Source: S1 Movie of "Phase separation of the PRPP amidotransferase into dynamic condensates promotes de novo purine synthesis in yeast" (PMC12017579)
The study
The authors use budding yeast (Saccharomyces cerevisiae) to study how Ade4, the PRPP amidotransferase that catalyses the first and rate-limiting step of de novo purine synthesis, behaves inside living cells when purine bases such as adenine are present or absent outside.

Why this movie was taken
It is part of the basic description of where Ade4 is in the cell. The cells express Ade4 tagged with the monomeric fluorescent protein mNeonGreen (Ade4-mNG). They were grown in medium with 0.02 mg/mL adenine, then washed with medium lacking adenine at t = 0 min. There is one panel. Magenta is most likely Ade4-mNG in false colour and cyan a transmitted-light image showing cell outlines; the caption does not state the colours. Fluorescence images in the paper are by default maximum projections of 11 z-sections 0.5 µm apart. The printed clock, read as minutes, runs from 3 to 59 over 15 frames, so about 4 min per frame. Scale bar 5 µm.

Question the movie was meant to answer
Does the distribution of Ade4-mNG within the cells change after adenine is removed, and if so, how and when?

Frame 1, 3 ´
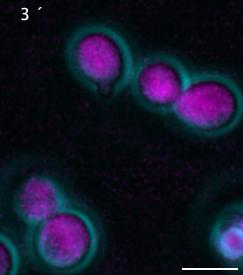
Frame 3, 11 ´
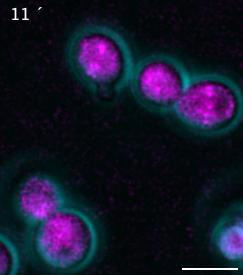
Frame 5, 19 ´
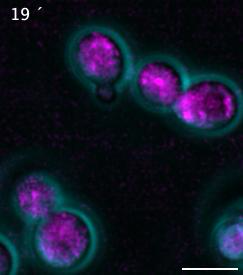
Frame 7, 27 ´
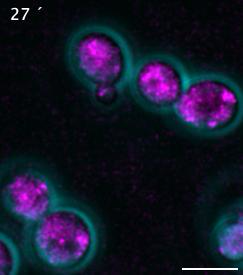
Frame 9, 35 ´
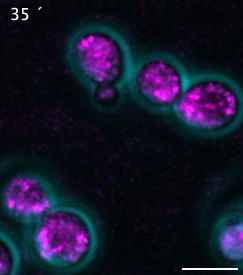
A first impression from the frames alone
Ade4 goes from dispersed to many small cytoplasmic bodies within 10-25 min of adenine removal. Seen: Ade4-mNG is smooth haze at 3 min, slightly grainy at 7 min and locally enriched at 11 min. Compact puncta fill the far upper cell at 15 min, and most cells in view hold bodies by 27 min. Whole-cell signal does not rise steadily. Inference: existing enzyme gathers in response to lost adenine, faster than a change in expression would easily explain. Falling purine nucleotides are a plausible but unmeasured trigger. According to the notes, mock-washed cells do not form comparable puncta and adding adenine disperses them, so the change is adenine-dependent. Whether assembly raises, lowers or merely accompanies Ade4 activity is open, and that makes it worth pursuing.

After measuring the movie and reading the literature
Yeast purine enzyme clusters after adenine removal
When adenine is washed away, an enzyme that starts purine production gathers from an even haze into many small dots over roughly 15 to 30 minutes, without its total signal rising in the cells of this movie; the source paper already shows this as its main result.

What cannot be tested here comes first: the movies measure neither purine metabolites nor enzyme flux, and no translation block was combined with this washout. Cause and function therefore rest on other experiments.

Ade4 starts purine synthesis. The first reader saw it change from a haze into many small cytoplasmic bodies 10-25 minutes after adenine removal. The pixels support this. Brightness contrast of Ade4-mNG rose in 5 of 5 measured cells of S1 and in 8 of 8 of the second depletion movie; the seven mock-washed cells changed little and none stayed over the mock-derived threshold for two successive frames. In S1, 3 of 5 cells were over that threshold at 15 min and 5 of 5 at 23 min. S2 is slower, not different from mock until 23-27 min. Total signal rose in 0 of 5 S1 cells, so enzyme was redistributed. Adding adenine reduced contrast in 12 of 12 cells, visibly within 5-9 min.

Some measurements went against the first description. The step from smooth at 3 min to grainy at 7 min also occurs in the mock wash, and the 11 min change depends on the measure. By a second, stricter contrast measure only 2 of 5 S1 cells pass at 27 min, although 5 of 5 do at 59 min, and one mock cell crosses it for two frames. Counting dim maxima does not separate the conditions well.

The interpretation is partly right. Gathering of existing enzyme fits. Falling purine nucleotides are a possible part of the trigger: salvage mutants show that adenine must be metabolised to dissolve foci, and AMP opposes assembly in vitro. But AMP, GMP and ATP scarcely change in the metabolomics, whereas PRPP is several-fold higher without adenine, and the authors favour PRPP competing with nucleotides. These data are not from the first 30 minutes. Translation-block tests are confounded, since rapamycin and diazaborine prevent assembly and dissolve existing foci, and cycloheximide dissolves them too. Fine bodies with three monomeric tags and their loss without the disordered tail argue against a tag artefact.

This is the paper's own headline observation: Fig 1E shows these three cells and Fig 1G plots the time course with its mock. Reversible adenine-dependent Ade4 bodies were known earlier. The slower growth of the tail-less mutant without adenine suggests a useful role, but I saw no direct flux measurement. The only residue, spread in onset between 13 cells, is not robust to the measure. The finding is real and already reported.

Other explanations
1. Wash stress, focus, compression or display (about 2%). For: first-frame smoothness is shared by all three wash movies; mock contrast drifts up slightly in 6 of 7 cells. Against: no sustained crossing in 7 of 7 mock cells by p98/median; background noise stable in S1.
2. New Ade4 synthesis as the main cause (about 3%). For: diazaborine and rapamycin block assembly; cycloheximide slowly dissolves formed foci (review response). Against: total signal rises in 0 of 5 S1 cells; rapamycin and diazaborine also dissolve preformed foci, so drug effects need not mean new Ade4. The decisive washout test with cycloheximide was not found.
3. Tag-driven clustering (about 5% for existence of bodies). For: GFP dimerisation exaggerates foci into 1-2 large ones. Against: mGFP, mNG and mKate2 give fine bodies; the same mNG tag gives none when the IDR is deleted. Tag-alone cells were not seen in the parts I read.
4. Vacuole exclusion (about 3%). For: dark regions occur in mock cells. Against: it does not make compact bright spots.
5. Inert storage instead of active enzyme: undecided. The IDR-less mutant grows slower without adenine, which favours usefulness; I saw no direct flux measurement.

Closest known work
PMC12017579 (source, opened): same cells, same claim, quantified; nothing of the observation is left as new.
PMC3566086 (opened, passages): states that the authors' earlier yeast work saw Ade4 reversibly form intracellular bodies in the presence and absence of adenine. Same enzyme and trigger; the passages read show no minute-scale time course with a monomeric tag, and the paper argues that transfected human purine enzymes form stress bodies or aggregates.
The original yeast report it cites was not found by search, and one guessed id was not in the open collection.
PMC7363121, PMC6066232 (abstracts only): human purinosomes; related idea, different cells, multi-enzyme bodies.
PMC4011332 (abstract only): glutamine synthetase filaments in starved yeast; assembly inactivates, different trigger.
Left as new: at most the cell-to-cell spread in onset, which the paper shows only as field averages with SD.

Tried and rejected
Raw maxima counting: the mock also gives 6-9 noise maxima per cell. Frame 1 to 2 graininess as biology: matched in the mock. Bleaching, focus and saturation: saturated pixels at most 1.8% of a cell, so contrast is slightly underestimated. Tracking single bodies: frame-to-frame correlation in the far upper cell is only 0.0-0.42, so identities cannot be followed at 4-min steps. Per-cell onset times: not robust to the measure. Two analysis scripts returned nothing and one stopped on missing values (34); the missing tests were then run (39).

